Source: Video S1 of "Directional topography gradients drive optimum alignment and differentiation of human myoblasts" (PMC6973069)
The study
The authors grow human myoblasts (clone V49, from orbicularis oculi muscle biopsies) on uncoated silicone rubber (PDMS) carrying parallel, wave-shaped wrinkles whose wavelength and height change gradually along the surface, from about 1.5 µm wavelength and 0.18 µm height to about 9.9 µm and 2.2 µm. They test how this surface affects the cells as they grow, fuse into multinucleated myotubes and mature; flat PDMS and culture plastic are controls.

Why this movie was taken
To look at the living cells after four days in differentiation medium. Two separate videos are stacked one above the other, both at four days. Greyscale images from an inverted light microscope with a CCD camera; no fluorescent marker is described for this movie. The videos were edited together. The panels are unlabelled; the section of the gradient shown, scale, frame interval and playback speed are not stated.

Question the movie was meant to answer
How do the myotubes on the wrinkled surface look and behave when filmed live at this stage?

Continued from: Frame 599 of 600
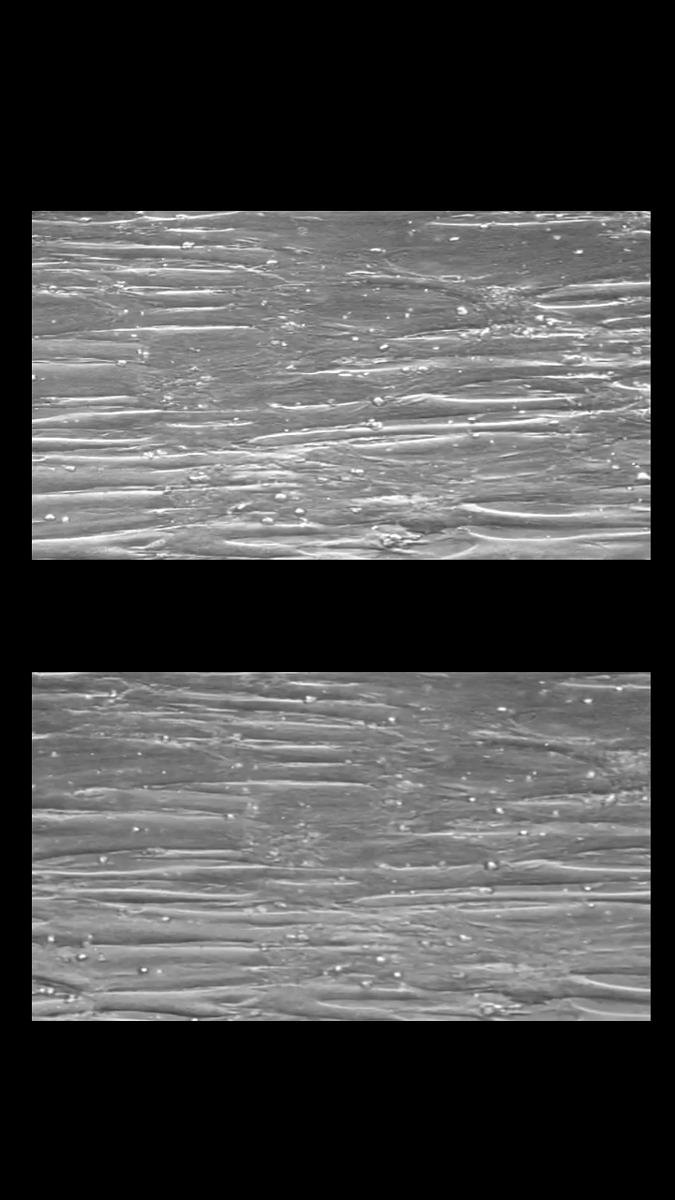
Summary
Human myoblasts fuse into long multinucleated myotubes, which assemble sarcomeres and couple excitation to shortening. Here the tubes lie nearly parallel, some ending at patches of finer cells, and they beat from the first frames to the last. The upper panel shows 22 contractions, about 27 frames apart. The lower shows about 28, some 22 frames apart. In each beat, tube edges and the bodies on them slide along the fibre axis by a small fraction of a rounded body's width, in opposite directions at different places, then return. The rise takes four or five frames, relaxation is somewhat slower, and a flat rest follows. Interval and strength hold steady. I saw no fusion or detachment.

Larger, slower movements of each whole field are drift, because tubes, bodies and patches share them. The shadows that deepen in the lower panel around frames 18–31 do not repeat with other beats, so they fit lighting or focus.

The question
Largely answered. The tubes look long, parallel and attached, and they behave as working muscle: repeated, regular, nearly simultaneous twitches. In the upper panel, frames 302, 309 and 318 show bodies being carried along a tube and back. The movie does not show whether the beating is spontaneous or paced; no stimulus is mentioned. The frame interval is unknown, so the rate in seconds and the reason for the two panels' different rhythms stay open. No flat control or gradient position is shown, so neither the alignment nor the contractility can be credited to the wrinkles. The panels cover overlapping parts of one culture and are not independent samples.

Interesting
Tubes across the field start within about a frame of each other, at intervals varying by only one or two per cent. I am confident of the timing, unsure of the cause. Human myotubes cultured without nerves typically do not contract spontaneously (PMC7909653), and pulses of about one per second make most C2C12 myotubes contract (PMC3534077), so pacing is plausible. Rat myotubes in culture can also fire together, apparently through electrical connections (PMC5095645). Calcium imaging with any stimulus off, then with a gap-junction blocker, would separate these.

The shared sites move in the same directions in both panels, although the rhythms differ. Where each place moves is thus fixed, probably by which tubes pull and where they are anchored. Traction-force imaging, or cutting one tube with a laser, would test this.

Only about a quarter of the field moves clearly. The patches of finer cells where tubes end are pulled, partly crosswise, and are probably passive. They may be unfused myoblasts or gaps left by lost tubes. Still tubes may be immature, unexcited or nearly isometric. Staining for PAX7, MyoD, myosin heavy chain and alpha-actinin after filming, matched to the movement, would show which.

The tubes stay attached to uncoated PDMS while beating. Fibronectin, laminin and vinculin staining could show how, and longer filming whether it lasts.

